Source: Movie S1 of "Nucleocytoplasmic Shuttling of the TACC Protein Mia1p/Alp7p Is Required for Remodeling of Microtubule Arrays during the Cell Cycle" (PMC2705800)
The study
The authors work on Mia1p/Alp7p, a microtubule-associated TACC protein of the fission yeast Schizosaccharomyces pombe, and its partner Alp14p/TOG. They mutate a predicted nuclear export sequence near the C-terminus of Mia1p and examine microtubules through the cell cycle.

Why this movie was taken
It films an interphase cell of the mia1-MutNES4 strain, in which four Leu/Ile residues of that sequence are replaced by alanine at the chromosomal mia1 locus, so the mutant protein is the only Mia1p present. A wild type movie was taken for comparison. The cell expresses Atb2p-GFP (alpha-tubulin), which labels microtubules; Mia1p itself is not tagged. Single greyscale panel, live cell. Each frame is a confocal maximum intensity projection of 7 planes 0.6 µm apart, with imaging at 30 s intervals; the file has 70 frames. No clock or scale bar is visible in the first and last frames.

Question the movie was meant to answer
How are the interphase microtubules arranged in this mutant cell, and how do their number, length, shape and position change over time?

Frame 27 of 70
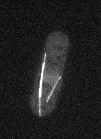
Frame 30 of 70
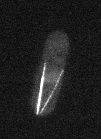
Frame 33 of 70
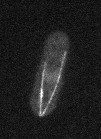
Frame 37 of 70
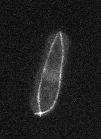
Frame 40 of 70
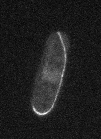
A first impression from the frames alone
The rod's nuclear-side end starts moving when its outer end meets the tip, as if the whole rod is pushed past the nucleus. Seen: the inner end stays nearly fixed at the nuclear edge while the outer end grows (26-28). Once the outer end reaches the cortex (about 30), the inner end moves backward at a nearly steady pace, similar to the earlier outer-end growth, and reaches the far tip by 36. The rod stays thin and fairly straight, and the nucleus does not visibly move with it. Inference: polymerization at the blocked end may translate the rod backward with its minus end leading, so the nuclear attachment slipped or was absent. That would waste the pushing force that normally centres the nucleus. Antiparallel growth starting at that moment is the alternative.

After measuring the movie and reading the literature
Tip-blocked microtubule may slide backward past the nucleus
In one mutant yeast cell, the inner end of one thin microtubule rod began to move back past the nucleus just as its outer end met the cell tip, as if the rod pushed itself off the wall, but a second microtubule growing the other way has not been ruled out.

The test that would settle this, a mark on the microtubule shaft or a label on its ends, cannot be made on this movie, and the substitute test is inconclusive. What follows concerns one event in one cell.

Fission yeast keep the nucleus central because microtubules linked to it push on the cell tips. The source mutant holds Mia1p in the nucleus, and its authors conclude that bundles are poorly organised at the nuclear envelope.

The observation is real. From frame 25 to 29 a thin rod grows from the nuclear edge to the lower tip at about 7 px per frame while its inner end creeps about 4 px. Between frames 29 and 30 the roles exchange: the outer end nearly stops and the inner end moves the other way, reaching the upper tip at 36. Elongation is similar before (6.85 px per frame, four uneven points) and after (7.25±0.22). Drift and repeated frames are excluded. The nucleus is not quite still: it shifts about 2 px with the rod, against about 44 px for the rod's end.

I favour one plus end, at the lower tip, growing throughout and pushing the rod backward once blocked (about 60%). The switch, the lack of a lasting brightness step in 30-35, and later growth and shrinkage at the lower end support it. Background-subtracted speckles lean toward it (difference in r 0.16±0.09), and template matching agrees in 6 of 6 frames within ±3 px but 4 of 6 at the exact lag.

Several measurements go the other way. Raw speckles do not separate the models (0.07±0.08), and raw consecutive frames peak nearer the cell-fixed lag. Brightness is uneven before contact. The curled lower end brightens later, so it may hold another microtubule. The upper end collapses in one frame at 61-62. Opposite growth starting at contact therefore keeps about 30%, and a rod in frames 62-70 of the same cell seems to extend in that way.

Nor is the behaviour general even here. Of three rods or bundles seen newly meeting a tip, one is clear, one partial (13-22) and one (59-66) curls without clear push-back. Wild type contains thin rods that I did not track, and the mitotic movies show no complete interphase cell. Dependence on the mutation is untested; so are polarity, attachment and the source of force.

Neither the text nor Fig 2 reports it. Pushing and weakened nuclear linkage are known; what is left as new is the timing of inner-end motion with tip contact in one rod. Older mia1 and gamma-tubulin papers were not opened.

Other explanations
(1) A second, oppositely oriented microtubule, or growth at the inner end, starting near contact: about 30%. For: antiparallel bundles are usual here; part of the speckle data (raw) leans this way; in 62-70 of the same cell a right rod with its lower end at the tip gains a dimmer extension upward (64-65), which looks like such growth (by eye, not tracked). Against: needs coincidence within one frame, no lasting overlap step in 30-35, and the upper end does not curl or shrink in 36-47.
(2) Motor sliding: about 7%. For: a loose rod could be carried. Against: starts at contact, speed near growth speed, outer end stays at the tip.
(3) Projection, drift or focus artefact: under 3%.
A mixture of translation and inner-end growth is possible; the creep of 25-29 leaves room for it.
Generality: a left rod reaching the upper tip in about 59-66 curls there without its inner end clearly moving back, so tip contact is not sufficient even in this cell.

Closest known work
NEAREST OPENED: PMC2705800 (source): same movie and strain, bundles poorly organised at the nuclear envelope and curling at tips. Left as new: the coupling in time, for one rod, between outer-end tip contact and inner-end motion past the nucleus.
PMC8015250 (opened, passages): the accepted model, citing Tran 2001, that growing microtubules push the nucleus. Same force source; there the nucleus moves, here chiefly the rod's end does.
PMC6008054 (opened, passages): mto1 mutants without nuclear-envelope nucleation centre the nucleus less well. Same theme; no rod translation in the passages returned.
PMC3989768 (opened, passages): single cytoplasmic microtubules nucleated from free Mto1[bonsai] puncta that stay on minus ends. Shows free microtubules; no push-back in the passages returned.
PMC2989437 (opened, keyword search gave no match). PMC6216294, PMC4154295, PMC4749977 (abstracts only): plus-end behaviour at tips and Alp7/Alp14 growth.
From memory, not opened: Zheng 2006, Zimmerman and Chang 2005, Daga 2006; any could already contain this behaviour.

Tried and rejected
Consecutive-frame speckle correlation: works on the pinned rod, fails on the short rod, leans against translation in raw data. Template matching: leans toward translation, but global best lags fall within 3 px of the rod-fixed lag in only 5 of 8 (subtracted) and 4 of 8 (raw) frames 28-35. First nuclear estimate of 4-5 px replaced by a box fit, 2 px.
Left bundle as a repeat: lower end at y 70 (13-14), 76-78 (15-17), 94, 105, 115 (20-22), with brightness per length falling from 369 to 213; automatic tracing jumped to the tip in 7, 10, 18 and 19, so it is only a partial case.
Last-20-px brightness rises to 69-100 in 36-41: an extra microtubule may lie in the curled end, which weakens the use of that curl as proof of polarity.
My earlier statement that no thin single rods were seen in wild type is withdrawn; thin rods are present there and were not tracked.
Nine literature searches (12, 21, 22, 28-30, 35-37) found no earlier report.

